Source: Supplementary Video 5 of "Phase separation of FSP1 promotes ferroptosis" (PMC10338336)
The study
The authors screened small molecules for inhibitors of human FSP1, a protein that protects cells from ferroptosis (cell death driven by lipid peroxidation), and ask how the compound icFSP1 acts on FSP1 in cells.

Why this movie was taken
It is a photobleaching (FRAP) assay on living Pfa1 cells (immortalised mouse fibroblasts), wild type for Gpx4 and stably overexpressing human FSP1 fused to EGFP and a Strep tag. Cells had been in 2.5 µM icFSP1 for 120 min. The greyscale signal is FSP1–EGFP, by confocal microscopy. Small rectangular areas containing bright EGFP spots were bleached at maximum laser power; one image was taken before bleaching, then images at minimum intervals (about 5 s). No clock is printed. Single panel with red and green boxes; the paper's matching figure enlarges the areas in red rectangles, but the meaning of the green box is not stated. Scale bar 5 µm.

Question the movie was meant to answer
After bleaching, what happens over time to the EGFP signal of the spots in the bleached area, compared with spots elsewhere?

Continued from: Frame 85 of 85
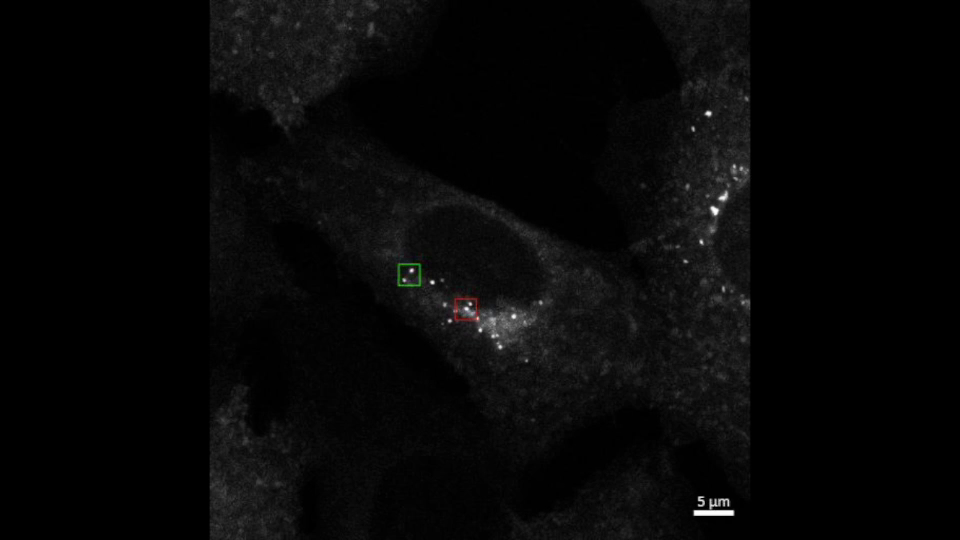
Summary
FSP1 normally works at membranes, regenerating lipid antioxidants. In these icFSP1-treated fibroblasts, FSP1–EGFP occupies a dim cytoplasmic pool, a perinuclear patch and compact bodies beside the nucleus (frame 1). By frame 6, the laser has destroyed most EGFP fluorescence in both boxes, halved the pool nearby and dimmed this whole side of the cell, which loses about a fifth of its total signal. Faint bodies brighten in place by frame 10. FSP1–EGFP refills the local pool and bodies through frames 19–44, unevenly, then more slowly from frame 55, with small gains still seen at frames 74 and 83. Unbleached bodies mostly stay bright while drifting or changing focus.

The bodies were bleached whole, so unbleached FSP1 must have entered from outside. As the bodies refill, the perinuclear patch falls by about 15% and the cytoplasm on the far side by about a tenth, while the cell's total stays constant and neighbouring cells do not dim. Fluorescent FSP1 is thus redistributing across one cell. The movie holds one image before bleaching and 19 after it, about 90 s if they are 5 s apart. The two leading bodies are halfway through their rise in roughly 15–20 s; the upper red-box body takes about 40 s. The local pool refills about as slowly, so supply may limit recovery as much as binding does. Exchange fits condensates, but also reversible binding to vesicles or droplets.

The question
After bleaching, FSP1–EGFP signal in the spots falls to about 15–20% of its starting level and then returns gradually, while most spots elsewhere stay bright. Frames 1 and 6 show baseline and loss, frames 10, 36 and 44 the return, and frames 66–85 the late slow phase. Both green-box bodies and the central red-box body end at about three-quarters of baseline, and the upper red-box body at little above half. The third red-box body also refills, but it moves and overlaps haze.

The movie answers the question well for this cell. Complete mixing would give about 80%, so the leading bodies leave little room for an immobile fraction. These are estimates: focus shifts, near-saturated baseline spots and surrounding haze limit them. Liquid condensation is not established here. The companion movies show the FSP1 spots appearing after icFSP1 is added and dispersing after washout, so the compound can cause such bodies.

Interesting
Exchange seems to be lost with time in the compound. In the companion movie at 240 min, larger, elongated bodies bleached the same way regain only a few per cent over an equal number of frames. The bodies may harden, or the dim pool that would refill them may be used up, since little of it is visible there. The contrast is clear, but it compares one cell with another. Bleaching half of a large body, which tests internal mixing without needing the pool, at several times in the same cells would separate these.

The bleached bodies recover at different rates: the upper red-box body lags throughout. Body size, binding strength or local FSP1 supply could differ. I am fairly sure of the difference, less of its cause. Tracking many bodies in 3D while measuring the pool beside each would test this.

Many bodies gather beside or within the bright perinuclear patch, and one probably moved about 1.8 µm toward it between frames 74 and 83. In companion movies, small spots that first appear across the cell later collect around the nucleus. They may be carried to, or held by, Golgi or ER membranes. The clustering is clear; the single movement is less certain. Organelle and droplet markers, fast volumetric imaging and nocodazole could test this.

